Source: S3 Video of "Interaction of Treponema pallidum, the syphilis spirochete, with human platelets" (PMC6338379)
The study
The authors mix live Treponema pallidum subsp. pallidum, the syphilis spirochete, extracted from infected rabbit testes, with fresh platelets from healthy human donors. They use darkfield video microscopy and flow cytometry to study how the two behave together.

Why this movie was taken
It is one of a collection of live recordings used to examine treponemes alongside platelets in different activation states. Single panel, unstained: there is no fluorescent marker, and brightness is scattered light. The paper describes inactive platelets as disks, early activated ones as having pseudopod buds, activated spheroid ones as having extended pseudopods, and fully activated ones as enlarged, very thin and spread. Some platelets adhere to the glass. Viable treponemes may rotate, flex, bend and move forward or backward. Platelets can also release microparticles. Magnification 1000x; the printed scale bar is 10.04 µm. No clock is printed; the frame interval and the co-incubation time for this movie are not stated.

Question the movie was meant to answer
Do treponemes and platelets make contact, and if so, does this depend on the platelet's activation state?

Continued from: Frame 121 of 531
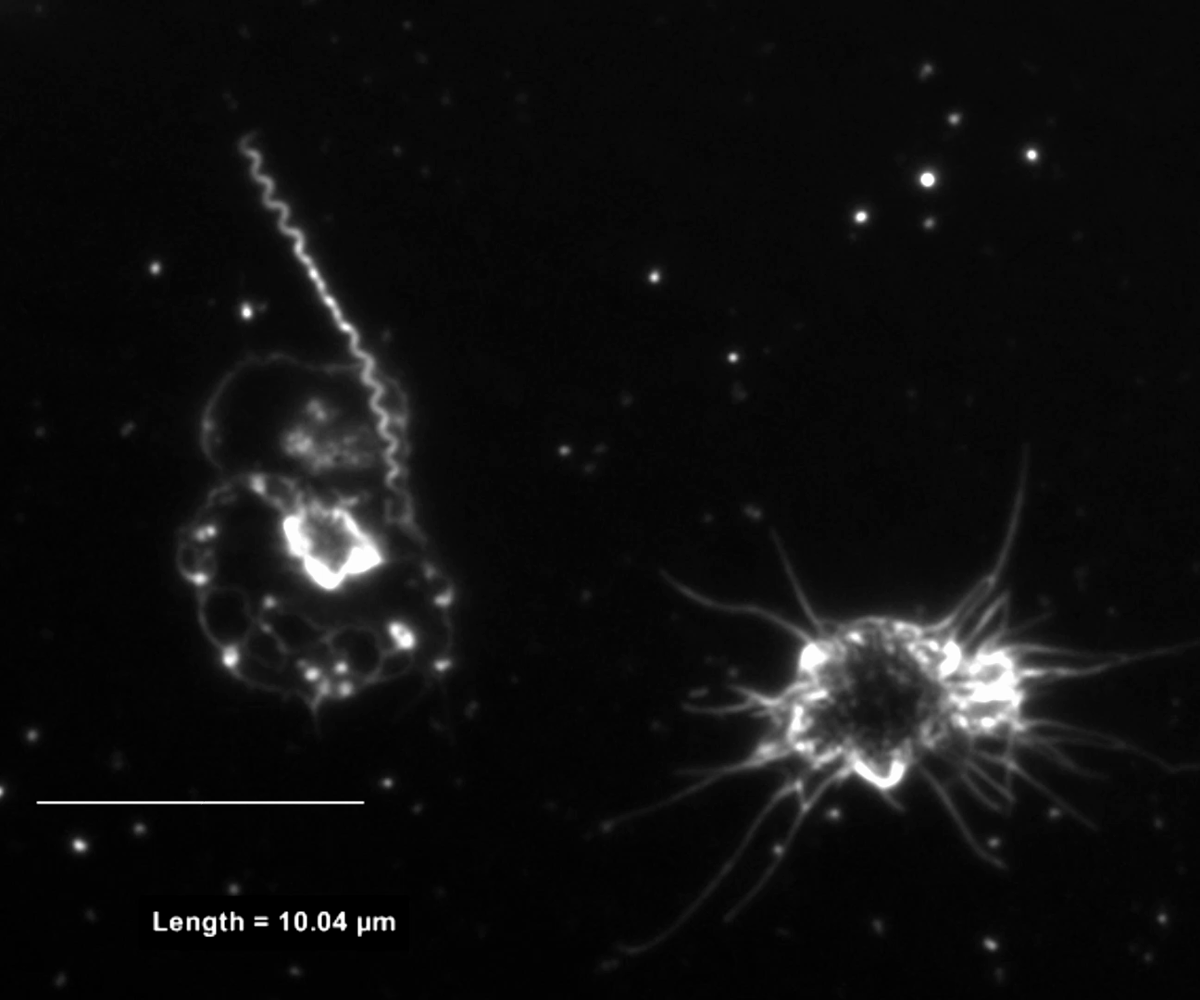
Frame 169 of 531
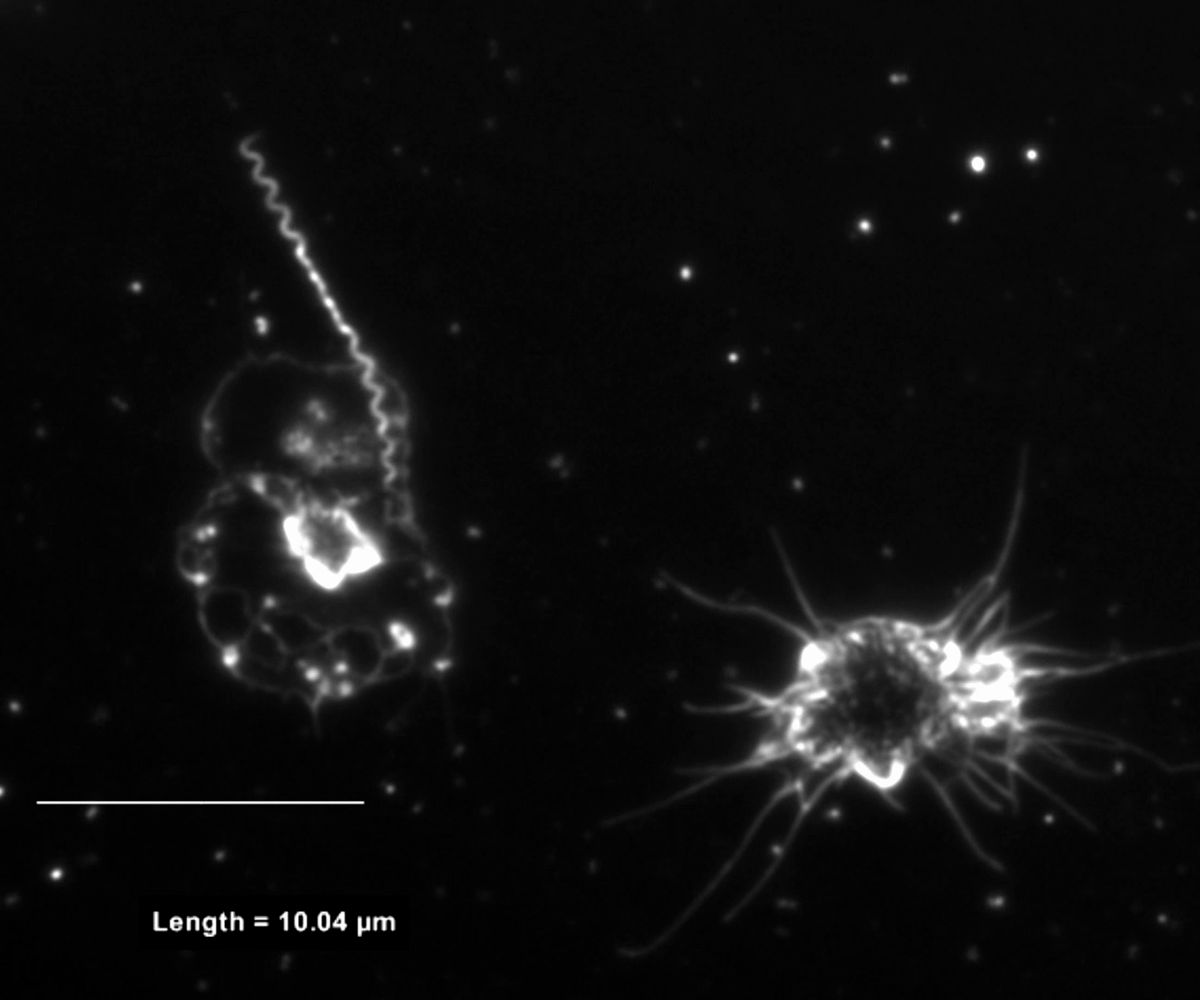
The treponeme keeps its station on the spread platelet and goes on turning. Its end over the lamella makes three more excursions toward the lateral margin, near frames 128, 145 and 156, each about 0.4 µm, and returns after each. Both ends lie almost where they were at frame 121, because three turns bring the bend round to the same side again. The earlier beat of roughly 17 frames per swing continues on average, so the flagella are probably running steadily, without stopping between excursions. The cell does not swim, and the repeated return after so many turns strengthens the case for restraint somewhere along its length, though not for any one site.

Neither platelet changes activation stage: the lamella, marginal compartments and long pseudopods persist. A bright free particle wanders about 1.6 µm while others stay fixed, probably on the glass.

The particle beside the upper lobe has come back to about 1 µm from the margin. My preference for free diffusion is therefore less secure; a long flexible tether remains possible.

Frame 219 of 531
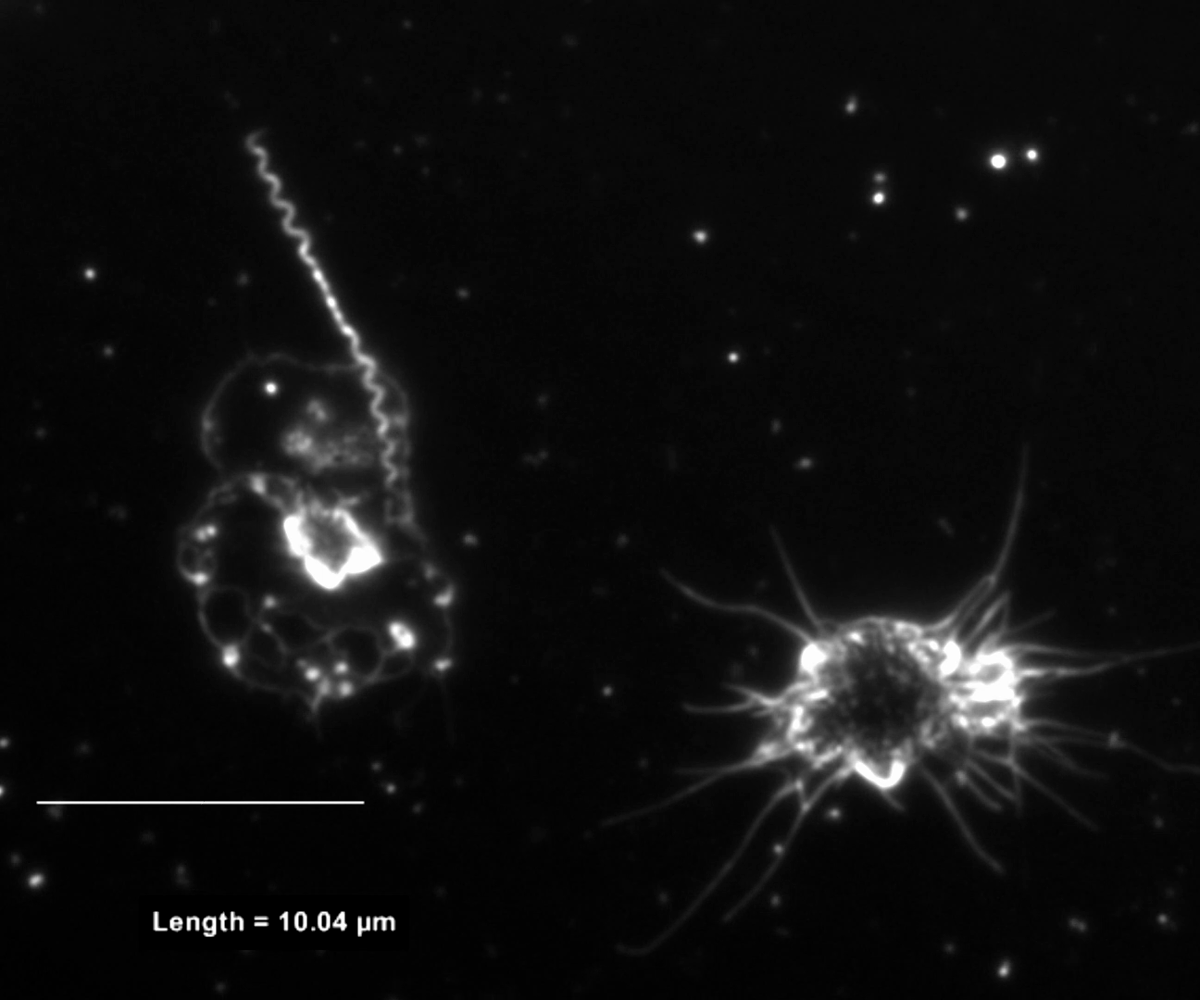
The treponeme makes about three more turns, and its free half now bends more than before. Near frame 173 the projecting tip swings about 0.5 µm toward the same side as the end over the lamella, reaching about 0.8 µm by frame 180 before falling back most of the way. The end over the lamella keeps its own rhythm, swinging about 0.5 µm toward the lateral margin near frames 173, 191 and 205 and returning each time. The body at the upper lobe's edge moves the opposite way. The part over the platelet thus keeps its range of movement while the free half shows extra bending, probably from an added flagellar or thermal flex; this is compatible with restraint on the platelet side. The sharp-looking switches and pauses do not show motors stopping, because successive images are often repeats and the coil crests keep advancing on average.

Neither platelet remodels, so this flexing causes no visible activation or retraction.

The particle that was beside the upper lobe crosses its outline and now lies about 1 µm inside, tumbling without deflecting the margin. It therefore probably sits above the lamella, which weakens my marginal-tether idea.

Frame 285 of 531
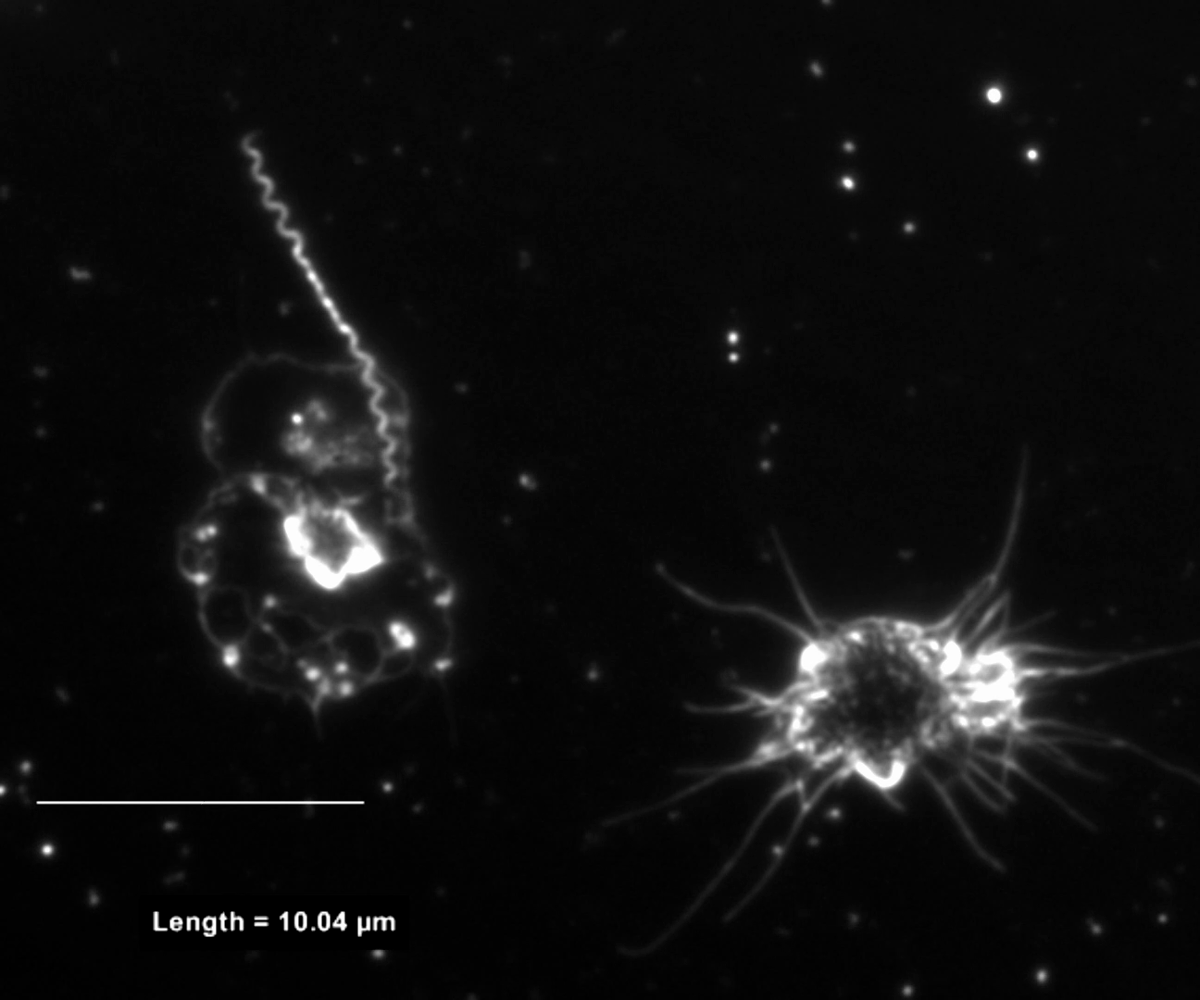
The treponeme still holds its station on the spread platelet and makes about four more turns. Its end over the lamella swings about 0.45 µm toward the lateral margin near frames 222, 241, 256 and 275 and returns each time, with the body straightening and bending again once per turn. The coil crests still run from the free tip toward the platelet. The pace, about 17 frames per turn, matches the earlier intervals, so the flagella appear to keep driving in one direction, and the cell remains active. Frames 219 and 285 show nearly the same bend, to within about 0.2 µm, because they fall at the same point of the turn; the bent shape is one phase of a cycle, not a resting posture. Restraint is still favoured, because all this turning produces no net travel.

Neither platelet changes stage. The spheroid's longest pseudopods sway slightly near their tips without clearly lengthening, so those tips are probably free of the glass.

The particle over the upper lobe has moved about 1.2 µm to its granular centre, still without disturbing the margin. This fits diffusion above the lamella, although a particle inside the platelet is not excluded.

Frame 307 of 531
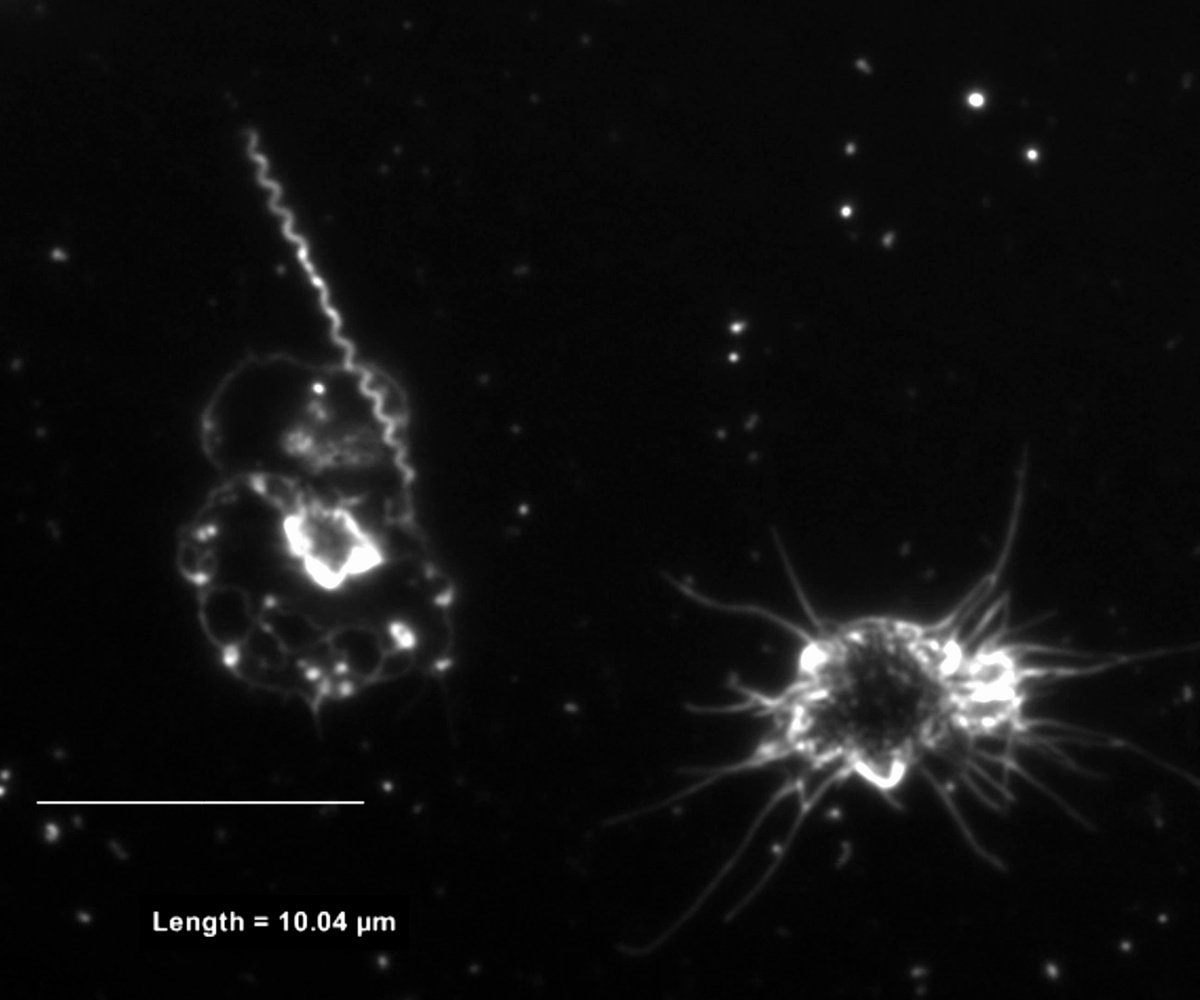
The treponeme goes through a little more than one further turn. It is straight from about frame 289 to 297, with its end over the lamella swung about 0.45 µm toward the lateral margin, bent again through frames 299–303, then straight once more by 307 after passing through an intermediate shape. This repeat fits the beat of about 17 frames seen since the start, and the coil crests again advance toward the platelet, so rhythmic drive by periplasmic flagella explains it far better than thermal switching.

I earlier placed the contact farther up than the groove. The body at the upper lobe's edge moves about 0.4 µm opposite to the end, and the stillest point lies nearly 2 µm inside that edge. That could mark an anchor on the lamella, but a second, slightly less still point lies about 2 µm outside the platelet, as expected of a bent body that simply turns, so a still point alone does not prove attachment.

Neither platelet changes stage. The particle over the upper lobe moves about 1.1 µm toward its outer margin, mostly early, then lingers, perhaps through transient sticking to the surface.

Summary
*Treponema pallidum* turns steadily on a fully activated, spread platelet through frame 307 without swimming away. Its coil crests travel from the free tip toward the platelet about once every 17 frames, roughly 18 turns in all. With the same beat, the end over the lamella swings about 0.45 µm toward the lateral margin and back and the free tip's curve changes sides; the body at the upper lobe's edge moves the opposite way. This is what a bent cell rolling about its axis, or sending waves along its body, would show. Spirochetes move by such rolling or undulation, driven by periplasmic flagella (PMC7225975). The free half also bends up to 0.8 µm near frame 180 and recovers.

From frame 308 the movie cuts to another field, without a scale bar. There a second treponeme lies lengthwise against an activated platelet with extended pseudopods, crossing among their bases. It also turns, about once every 17 frames, with crests moving outward along one projecting end, and it is still there at frame 531. Its other end swings early and then stays bent closer to the platelet.

The platelets in both fields keep their shapes, apart from slight swaying at some pseudopod tips, so most actin remodelling was probably finished. Free particles wander by Brownian motion, with no sign of flow. Without a clock, real rates are unknown.

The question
The movie answers this partly. One treponeme overlaps a fully spread platelet and another lies along a platelet with extended pseudopods, each for the whole of its clip, so lasting association is not limited to one activated stage. Attachment is likely: in the first field about 18 turns of a coil of 0.9 µm pitch move the cell less than 0.3 µm, whereas two other swimming spirochetes gain about 0.17–0.27 of a pitch per turn (PMC7225975). Still, *T. denticola* cannot swim in medium without polymer (PMC7225975), so turning in place does not prove a bond, and the platelet, the glass or mere overlap cannot be separated in one projection. No contact forms or breaks, and no platelet margin is seen to be pulled.

Dependence on activation is not answered. Nothing touches the spheroid platelet in the first field, but no inactive or early activated platelet is present in either field for comparison. Sustained one-way turning shows that both treponemes are alive.

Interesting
1. Each treponeme keeps turning one way while staying on its platelet. The first repeats its bend about 18 times, and pseudopods and platelet margins show no such beat, so stage movement is excluded. Confidence is high in the turning, moderate in restraint. Comparing turn rate and travel of platelet-associated and free treponemes, with a clock and in media of known viscosity, would test it.

2. The stillest point of the first treponeme lies along the body, nearly 2 µm inside the upper lobe's edge, not at an end. It could be an adhesion site, but a second still point outside the platelet suggests the turning of a bent body alone may explain both. Confidence in an anchor there is low. Interference reflection imaging, gentle flow or an optical trap could test it.

3. The first treponeme's coils stay shallow mid-body and deep toward both ends throughout the turning, in bent and straight postures alike. A flat wave merely seen edge-on should deepen as the cell rolls, so the body is probably really straighter there, perhaps where flagella from the two ends meet. Confidence is high in the pattern, low in the cause. Fast three-dimensional tracking or cryo-electron tomography could test it.

